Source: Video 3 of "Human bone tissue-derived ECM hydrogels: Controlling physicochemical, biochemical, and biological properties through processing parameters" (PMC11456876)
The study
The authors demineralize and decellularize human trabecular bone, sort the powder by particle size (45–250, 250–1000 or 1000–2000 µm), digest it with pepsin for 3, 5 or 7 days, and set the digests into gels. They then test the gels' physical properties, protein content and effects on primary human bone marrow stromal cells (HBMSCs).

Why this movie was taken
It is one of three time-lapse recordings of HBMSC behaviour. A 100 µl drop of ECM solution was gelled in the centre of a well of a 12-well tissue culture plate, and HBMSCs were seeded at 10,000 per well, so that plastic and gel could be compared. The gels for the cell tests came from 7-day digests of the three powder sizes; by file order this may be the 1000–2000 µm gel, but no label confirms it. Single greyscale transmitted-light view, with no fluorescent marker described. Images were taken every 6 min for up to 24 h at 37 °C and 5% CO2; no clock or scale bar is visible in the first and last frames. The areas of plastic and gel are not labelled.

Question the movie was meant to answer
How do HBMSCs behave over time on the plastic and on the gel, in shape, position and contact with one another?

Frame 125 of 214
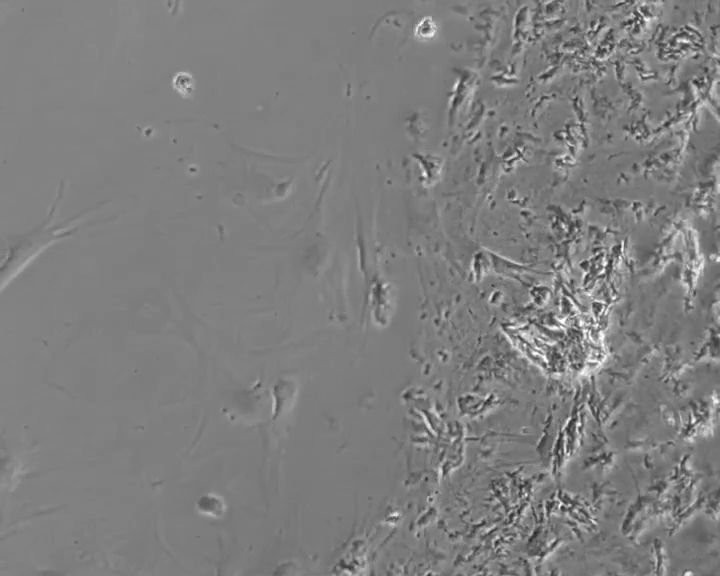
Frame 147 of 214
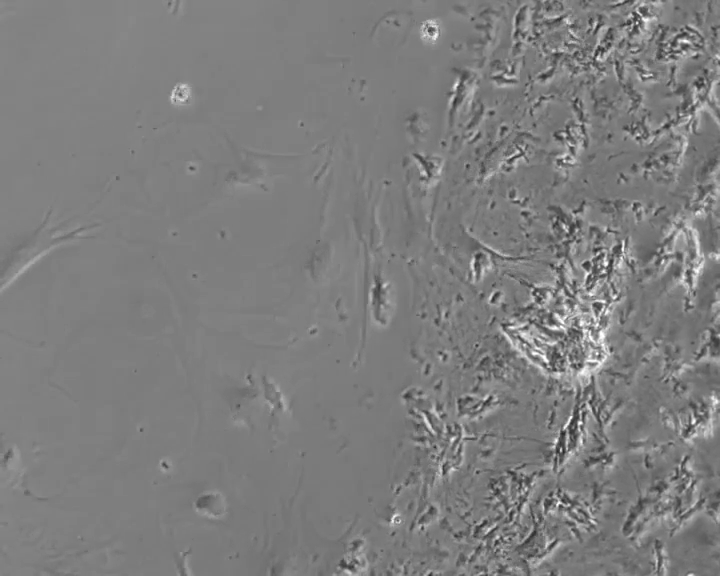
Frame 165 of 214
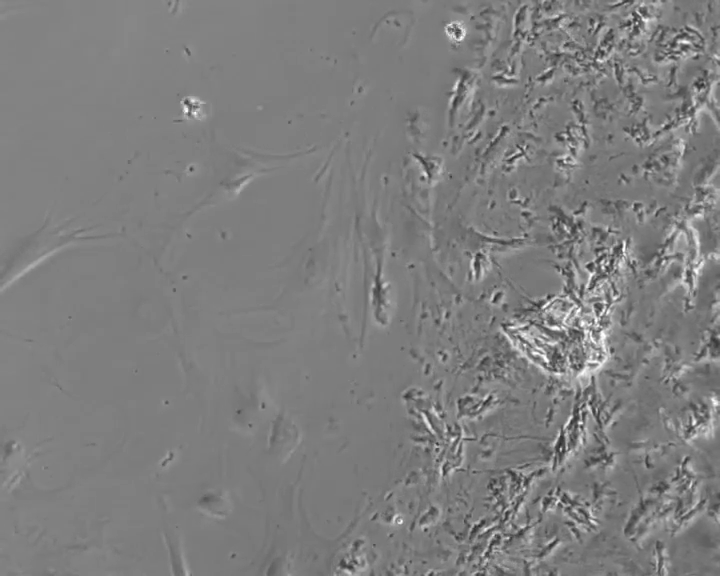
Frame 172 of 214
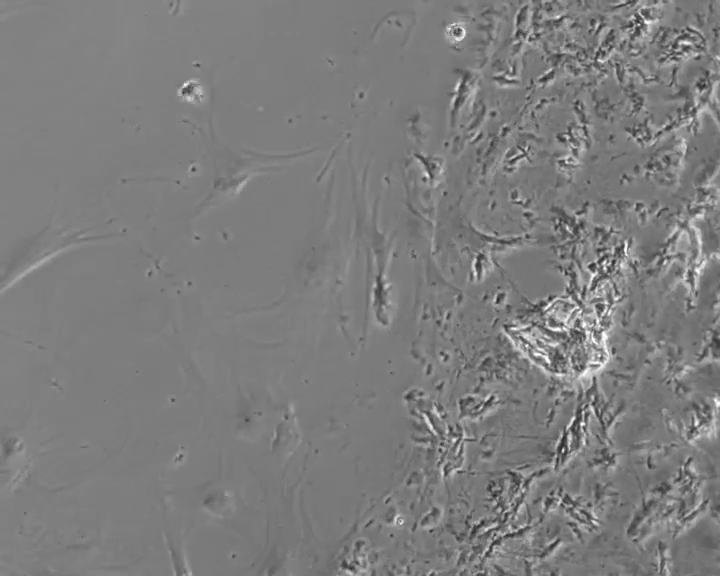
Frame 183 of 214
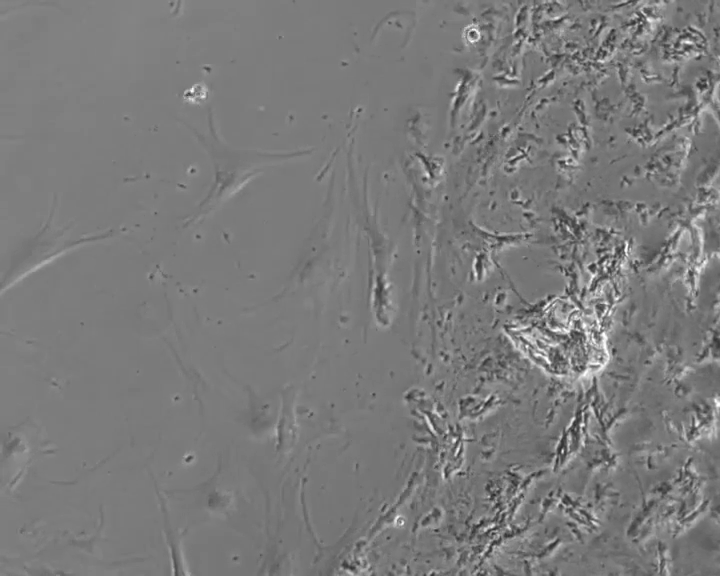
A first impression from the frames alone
Disappearance of a straight tether comes just before matrix recoil. Seen: a thin straight line runs from the edge fragments to the strands from about frame 116, beside a dark patch that merges with the strands. It is visible at frame 172 and hard to find at frame 177, and the flanking fragments have slid most of the way back by frame 183. Inference: the line is a tensed cell process or cord, and its loss permitted most of the elastic return. This is the best timing evidence in the movie for which structure held the load. Some easing began by frame 165, so the tether cannot be the only load path.

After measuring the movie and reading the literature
Matrix sprang back before the thread let go
A thin thread between two clumps of bone-matrix gel did disappear, but in this single event the clumps had almost finished moving apart before the thread's end began to withdraw, so its disappearance did not set them free.

What cannot be tested here comes first. There is no label, no beads and no cut or drug, and frames are 6 min apart. Which structure bore the load is unknown, and everything below concerns one event.

The first reader proposed that a thin line between matrix fragments was a tensed cord, and that its loss between frames 172 and 177 let the matrix spring back. The line is real. It appears near frame 108 beside a flat dark patch, probably a spread cell, which then moves right into the strands. Its loss is real too. Its left end stays put to frame 168, thins, and withdraws rightward as a bead-tipped stub at 174-175, leaving a stump by 176, with sharp surroundings. That is how a cell process retracts, though its identity is inferred.

The causal claim fails. I measured gaps between gel patches on either side of the line, which need no drift correction. All 180 of 180 trackable pairs, from 20 left and 9 right patches, opened by more than 1 px before frame 172; the median change over 172-178 was -0.08 px. About 86% of the opening was done by frame 168, before the left end moved. The line was bowed when the gap was narrowest and straightened as it opened. Smooth stretch of the field explains at most 0.16 px of about 2 px, and the tracker does detect a sharp 6 px move elsewhere.

Several measurements cut the other way. The opening is centred on the band that holds the line, largest at y=450, and is nearly absent just above it. The right part of the line was already losing contrast from frame 156 to 168. So weakening of the line before it vanished could have contributed. One neighbouring gap narrowed rather than opened. The lower fragment kept moving long after the line had gone, without speeding up. The gap partly closed again by 183. Random pairs in quiet gel vary by about 1.2 px, so the effect is small.

The simplest account is that the cell spanning this band eased, the sides parted, its edge or trailing process was drawn straight, and that process then withdrew. A second cell probably moved the lower fragment.

The source paper shows this field in Fig. 8b (1000 row) but describes only spreading and migration. Stretch and recoil of matrix by cells is published (PMC6414652), as are protrusion retraction with matrix relaxation and retraction fibres in human marrow stromal cells. Only the order of events in one case is left, and that is not enough to call new.

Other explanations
(1) Early slip or weakening of the line itself, before it vanished. For: right part thins 156-168; left end fades from 168; opening lies in the line's band. Against: 58% of opening by frame 166 and 86% by 168, with the left end still in place, and the line grew straighter, not slacker. About 20%.
(2) First reader's version, loss at 172-177 released most of the return. Against: post-loss gap change -0.08 px, 0 of 180 pairs. For: only the slow continued drift of the lower fragment. About 3%.
(3) Another cell or load path: the dark triangular cell near x~530, y~540 that changes at 147-172, or the lower line visible to about 190. For: the lower fragment starts at 152 and row 530 opens earlier. Against: the opening beside the line peaks at y=450, not at that cell. About 17% as the main cause; it probably explains the lower fragment.
(4) Tilt, focus or drift. Against: smooth stretch accounts for 0.12-0.16 of about 2 px, and rows 310-390 hardly change. About 5%.

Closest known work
Nearest: PMC6414652 (opened by passages). Cells stretch fibrous matrix; failure of trailing-edge adhesions gives sudden recoil and cell translocation. Same: cell-driven stretch and return of a soft matrix. Differs: there recoil accompanies adhesion failure, with beads and many cells; here most opening comes before the line withdraws, in one event. What is left as new is only that order, n=1.
PMC6946139 (opened by passages): protrusion retraction tracked with matrix displacement, 1 min to 4 s; displacement falls alongside retraction. Endothelial sprouts.
PMC2764386 (opened by passages): protrusive and retractile activity of fibroblasts contracts collagen.
PMC9926842 (opened by passages): human marrow stromal cells leave retraction fibres with bulges, on fibronectin-coated glass.
PMC6689027 (not opened, search opening only): filopodia adhesion under force.

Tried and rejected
Phase-correlation fields were too noisy; replaced by template matching. A six-patch drift reference was inconsistent; replaced by many patches and drift-free gaps. Plastic-side drift was bimodal because fixed pattern holds some patches at zero; not used. My earlier argument that motion was greatest well below the line was dropped: it is true of the lower fragment, but row-wise gaps put the opening beside the line largest at y=450. Automatic tip traces after frame 172 depend on threshold, so the images were used there. No pixel size in the file, so no microns.

